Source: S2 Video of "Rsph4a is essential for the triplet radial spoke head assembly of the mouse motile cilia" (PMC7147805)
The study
The authors compare wild-type mice with mice lacking Rsph4a, the counterpart of a human primary ciliary dyskinesia gene related to the radial spoke head, a structure inside the cilium. They film beating cilia in trachea, brain ependyma and oviduct, and examine cilium structure and protein location.

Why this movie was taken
It shows tracheal cilia of an Rsph4a knockout mouse; a companion movie shows wild-type trachea. Tissue was dissected at postnatal day 21, placed in medium under a cover glass and filmed live with transmitted halogen light through a 100× oil objective. There is no fluorescent marker; grey levels are image contrast only. Single panel, with no printed clock or scale bar. Tracheal cilia were recorded at 200 frames per second (5 ms apart) and the movie is stated to play at 10 frames per second; whether every recorded frame was kept is not stated. Original pixel size was 0.082 µm, so the field is about 16 by 14 µm if not rescaled.

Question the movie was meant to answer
How do tracheal cilia move when Rsph4a is missing, and what path do their tips follow?

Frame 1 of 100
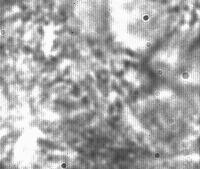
Multiciliated cells of the mouse trachea carry tufts of motile cilia, which normally sweep mucus along the airway. Each motile cilium is built on an axoneme of nine doublet microtubules around a central pair. Dynein arms slide neighbouring doublets using ATP, and links within the axoneme turn that sliding into bending. Radial spokes reach inward from the doublets, and their heads face the central pair, a contact thought to help choose which dyneins are active at each moment. In wild-type airway this produces a largely planar beat, with a fast effective stroke and a slower, bent recovery stroke. These cells lack Rsph4a, so the movie asks whether the dyneins can still drive bending and, if so, what path the tips follow without a normal spoke head. In patients with RSPH4A mutations, cilia often rotate or beat stiffly.

In this unlabelled tissue, the cilia probably account for the crowded dark spots and short curved streaks near the middle of the field, seen from above or obliquely as tips and bent shafts at different heights. The knockout cells therefore seem to have grown cilia. One 5 ms snapshot cannot show whether they move; that needs the same tips followed through time.

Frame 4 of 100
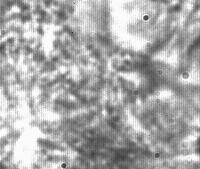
The knockout cilia are moving, so their dyneins probably still slide doublets and bend the axoneme without Rsph4a. In about 15 ms, if every recorded frame was kept, the spots and short shafts in the central tuft rearrange from one frame to the next, while the surrounding tissue keeps its outline. Drift of the whole tissue therefore cannot explain the change. At the tuft's edge, beside the dark tissue border, separate streaks and a spot give way to a compact, hooked shape over the four frames, as expected if shafts swing or bend through the focal plane. Fluid stirred by neighbours could add some passive movement.

Losing the spoke-head protein would then disturb how dynein activity is distributed around the axoneme more than whether force is made, though this is inference. Individual tips blur and overlap too much to follow, and no tip has visibly closed a loop or reversed along a line, so rotation and planar beating both remain possible.

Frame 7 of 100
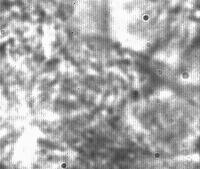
The knockout cilia keep sweeping, and one short stretch of a possible tip path can now be followed. Where the tuft meets the bright gap, a compact dark spot, probably a tip or a shaft seen nearly end-on, slides along the margin toward the dark tissue border. It covers roughly half a micrometre in the last 5 ms, if all frames were kept and the scale holds. That is about 100 µm/s, a plausible speed for an actively beating tip. A smooth dark arc then trails behind it, as if more of a bent shaft had come to lie in the focal plane.

Farther along the border, a diffuse bar tightens into a dark spot with little displacement, while the hooked shape flattens to a thin bar. These cilia are probably tilting or bending through the focal plane, so some movement seems to lie outside a single plane. This fits rotation, but an obliquely viewed planar stroke could look the same; no tip has returned to its starting point.

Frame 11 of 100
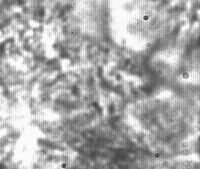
The knockout cilia change tilt and bend quickly but not in unison. Over about 20 ms, if all frames were kept, a long oblique shaft on the far side of the tuft first sharpens, then within about 5 ms shortens and loses contrast, while separate compact spots stand out nearby. The cilia there are probably swinging from lying along the focal plane to pointing through it. A short shaft then appears mid-tuft and by the end belongs to a bent profile almost 3 µm long, which may be one curved cilium or two overlapping.

Meanwhile a dark spot on the side of the tuft away from the tissue border holds its place for the last 10 ms. It could be a cilium at a turning point, a nearly upright shaft, or one that has stalled. The tip candidate followed earlier fades into the tissue border, so its path cannot be closed. These tilts fit rotation driven by less well-ordered dynein activity, but do not exclude a planar stroke seen obliquely.

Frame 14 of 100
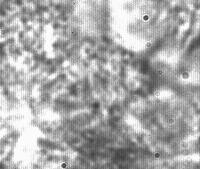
The tuft keeps reshaping in patches, as expected if each knockout cilium runs its own dynein cycle with only loose coupling to its neighbours. The bent profile in mid-tuft breaks into separate weak spots within about 5 ms, if all frames were kept, and does not re-form. That favours shafts crossing briefly, or one curved cilium leaving focus. At the tuft's lower edge, an oblique shaft about 1 µm long shrinks over 10 to 15 ms to a compact dark spot that barely moves, so this cilium is probably tilting toward upright.

Next to the dark tissue border, compact spots regroup and then give way to a faint elongated streak, which suggests a shaft tipping the other way, although its identity is uncertain.

The dark spot on the side away from the border has now held its place for about 25 ms. Human nasal cilia beat about 10 times per second in healthy controls (PMC9257073), so 25 ms would be only a quarter of such a cycle. A slow turning phase therefore remains plausible, as do a stalled cilium and a fixed structure. No tip has closed a loop, so rotation remains unproven.

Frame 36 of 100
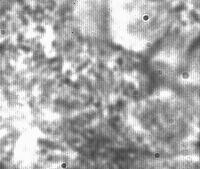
The knockout cilia keep beating, and their shafts can still bend strongly, so dynein force seems to remain effective without Rsph4a. Over about 110 ms, if all frames were kept, mid-tuft runs through about two cycles, with dark profiles crossing it roughly 55 ms apart. The direction of local motion there turns clockwise, as viewed, by about 20° every 5 ms. A stroke along one line would reverse instead of turning, so this is good evidence for an elliptical, rotating beat in that patch. Twice, a dark spot swings toward the tissue border and then curls back, tracing part of such a path, though neither loop is closed.

Midway, on the side away from the border, a hooked profile about 3 µm long persists for at least 5 ms, opens into a rounded arc about 10 ms later, then is lost. This is probably one cilium changing curvature as it crosses the focal plane, though overlapping shafts remain possible.

The dark spot on that side vanishes, returns about 70 ms after its earlier appearance, merges with the hook, then fades again. This counts against a stalled cilium or fixed structure and suggests a beating shaft passing the same slow part of its cycle.

Beside the tissue border, a ring roughly 1 µm wide lasts about 30 ms, then gives way to a compact spot. Curved shafts or a defocus halo could draw such a ring, so it is weaker evidence than the turning motion.

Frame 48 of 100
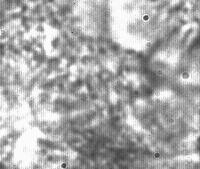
The knockout tuft runs through another change of tilt and returns to a similar state, so its dyneins are still driving repeated bending rather than one-off twitches. Over about 60 ms, if all frames were kept, end-on spots give way to long profiles, including an oblique streak about 4 µm long late on, then to short curved pieces and spots again. The streak could be one shaft lying in the focal plane or several overlapping, perhaps briefly aligned by shared flow.

In mid-tuft the direction of motion keeps turning clockwise, by close to 30° every 5 ms, so it completes nearly one full turn in this cycle. Bending there seems to travel around the axoneme rather than reverse in one plane.

Near the tissue border, the compact spot that followed the ring lengthens within about 10 ms into a short oblique bar. By 20 to 30 ms a bar nearly 2 µm long lies at a shallower angle, then fades. If this is one cilium, it tips over while its direction turns, which fits rotation better than a planar stroke, though a neighbour may have replaced it.

Beyond the bright gap, long streaks, probably shafts seen from the side, also change curvature. No single tip can be followed around the whole path.

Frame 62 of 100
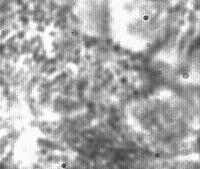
The knockout cilia are still beating without Rsph4a, and their dyneins probably repeat a bending cycle. The tuft again passes from spots through long profiles and back to spots and short curved shafts, over about 70 ms if all frames were kept. On the side away from the dark tissue border, an oblique bar beside a curved profile disappears, and a similar pair returns at nearly the same place about 50 ms later. If this is one cilium completing one beat, its rate would be near 20 per second, but a neighbour's shaft could have supplied the second pair.

In mid-tuft, thin slanted profiles up to nearly 4 µm long give way to steeper, wavy ones about 2 µm long. Shafts there change direction as well as tilt, and the direction of motion still turns clockwise over most of this patch, though less steadily than in the last cycle. That favours a rotating beat over a back-and-forth stroke. Toward the far side of the tuft no consistent turning sense shows, so the cilia there may follow other paths or overlap too much to read. Beside the border, short bars linger for about 25 ms before a compact spot stands out nearby.

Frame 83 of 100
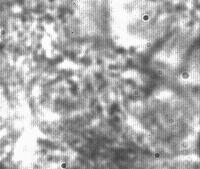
The knockout cilia keep cycling with no visible loss of vigour over about 105 ms, if all frames were kept, so their dyneins seem to sustain repeated bending without Rsph4a. In mid-tuft, a steep dark bar gives way to blurred streaks, and a similar bar stands at nearly the same place about 55 ms later. That suggests a beat near 18 per second, although a neighbour could supply the second bar.

Between those poses, a shallow, bowed profile nearly 2 µm long crosses the same spot for at least 5 ms. A long, steep profile replaces it about 10 ms later, then shortens to the bar and finally to a spot. If these are one cilium, its shaft turns in direction as well as tilting.

The motion supports that reading. Throughout mid-tuft its direction turns clockwise by about 24° every 5 ms, and late in the interval a dark spot, probably a tip or a shaft seen nearly end-on, swings toward the tissue border and curls back over about 15 ms. It is lost among its neighbours before the loop closes. A rotating, elliptical beat is now the best reading here, with crossing neighbours the remaining alternative for any single spot.

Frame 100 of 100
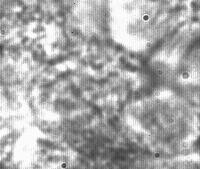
The knockout cilia complete about one and a half more bending cycles and are still beating at the end, so their dyneins keep cycling without Rsph4a. On the side away from the tissue border, an oblique shaft appears about 20 ms into the interval, is lost, and returns along nearly the same line 55 to 65 ms later, if all frames were kept. That suggests 15 to 18 beats per second, although a neighbour could supply the second shaft.

Between those poses, a steep, kinked profile roughly 2 µm long sharpens in mid-tuft, shifts slightly within 5 ms, and is lost 10 ms later. The part of the tuft toward the border sharpens and softens with it, but the far side does not, so shared timing seems local and could partly reflect focus.

Near the border, a hooked patch compacts, then extends into a 1.5 µm bar, as if a shaft tips over. In mid-tuft, motion again turns clockwise over nearly the whole patch, and a dark spot repeats the earlier arc: it swings toward the border, then curls back along the tuft's lower edge over about 25 ms. The same half-loop in separate cycles is hard to explain by chance crossings and points to a rotating beat, though no single tip is followed all the way round.

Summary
Tracheal multiciliated cells move mucus with cilia whose dyneins slide neighbouring doublet microtubules; axonemal links turn sliding into bending, and radial spokes help decide which dyneins act when. Without Rsph4a these cilia still beat throughout, about 0.5 s if every 5 ms frame was kept. From 0 to 30 ms (frames 1 to 7), tips and shafts rearrange inside still tissue, and a candidate tip moves at about 100 µm/s. By 175 ms (frame 36), hooked and rounded profiles show that shafts can bend strongly. The tuft then repeatedly passes from end-on spots to long profiles and back.

In mid-tuft, dark profiles pass near frames 11, 22, 33, 44, 56, 68, 79 and 91, about every 57 ms. The beat there is 17 to 17.5 per second, the same in both halves of the movie. The side away from the tissue border runs mostly slower, near 14 per second. The dyneins therefore sustain a rhythmic cycle. What the missing protein probably disturbs is the pattern of dynein activity around the axoneme; the rotating motion fits this, but the movie does not show dynein activity.

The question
Largely answered for mid-tuft. The knockout cilia move vigorously and cyclically, and the direction of local motion turns steadily clockwise, as viewed, at the beat frequency, instead of reversing along one line. The motion is elliptical, with a short axis roughly 0.6 of the long one. Averaging all cycles at this rhythm shows one dark spot running clockwise around a nearly closed loop of about 1.2 by 2 µm, and another repeating a half-loop toward the tissue border and back, seen directly near frames 22 to 26, 34 to 37, 80 to 84 and 93 to 98. In the companion wild-type trachea, motion has no preferred turning sense and stays closer to one axis, as planar beating should, though that tuft also moves more slowly in its clip.

Limits remain. No single tip was followed around a whole loop in one cycle, the turning sense is less consistent at the tuft's edges, and timing differences between neighbours or focus could distort the loop's shape. Elsewhere, rotation is known in patients with RSPH4A variants (PMC9257073) and in mouse ependymal cilia lacking Rsph9 (PMC7382491). Rsph4a knockout mice lack all three spoke heads (PMC9915723), and the contact between spoke and central pair is thought to keep the beat planar (PMC4049301).

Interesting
1. The mid-tuft rhythm stays regular for about eight passes while its path rotates. The dynein switching clock may not need a normal spoke head, which may instead confine the bend to one plane. Loss of Rsph9 in ependyma likewise changed the path without a significant change in frequency (PMC7382491). I am fairly sure of the regularity, less sure of the cause. Compare frequency and path in wild-type and knockout cells at matched temperature and ATP.

2. A patch a few micrometres wide in mid-tuft shares one rhythm and turning sense, while the side away from the border beats mostly near 14 per second. Contrast does not rise and fall together across the tuft over the whole movie. Neighbours may couple through fluid only over short distances when they rotate. Confidence is moderate, since overlap and focus blur the edges. Map phase cilium by cilium and change medium viscosity.

3. A dark spot away from the border holds its place for about 25 ms, to frame 14, and looks stalled, yet it darkens again about every 70 ms. It is probably a cilium, or a small group, lingering at the same part of a slower cycle. Confidence is moderate for the rhythm and low for the identity. Label single tips sparsely, image them in three dimensions, then examine the same cilia by electron tomography; tracer beads would show whether they drive net flow.

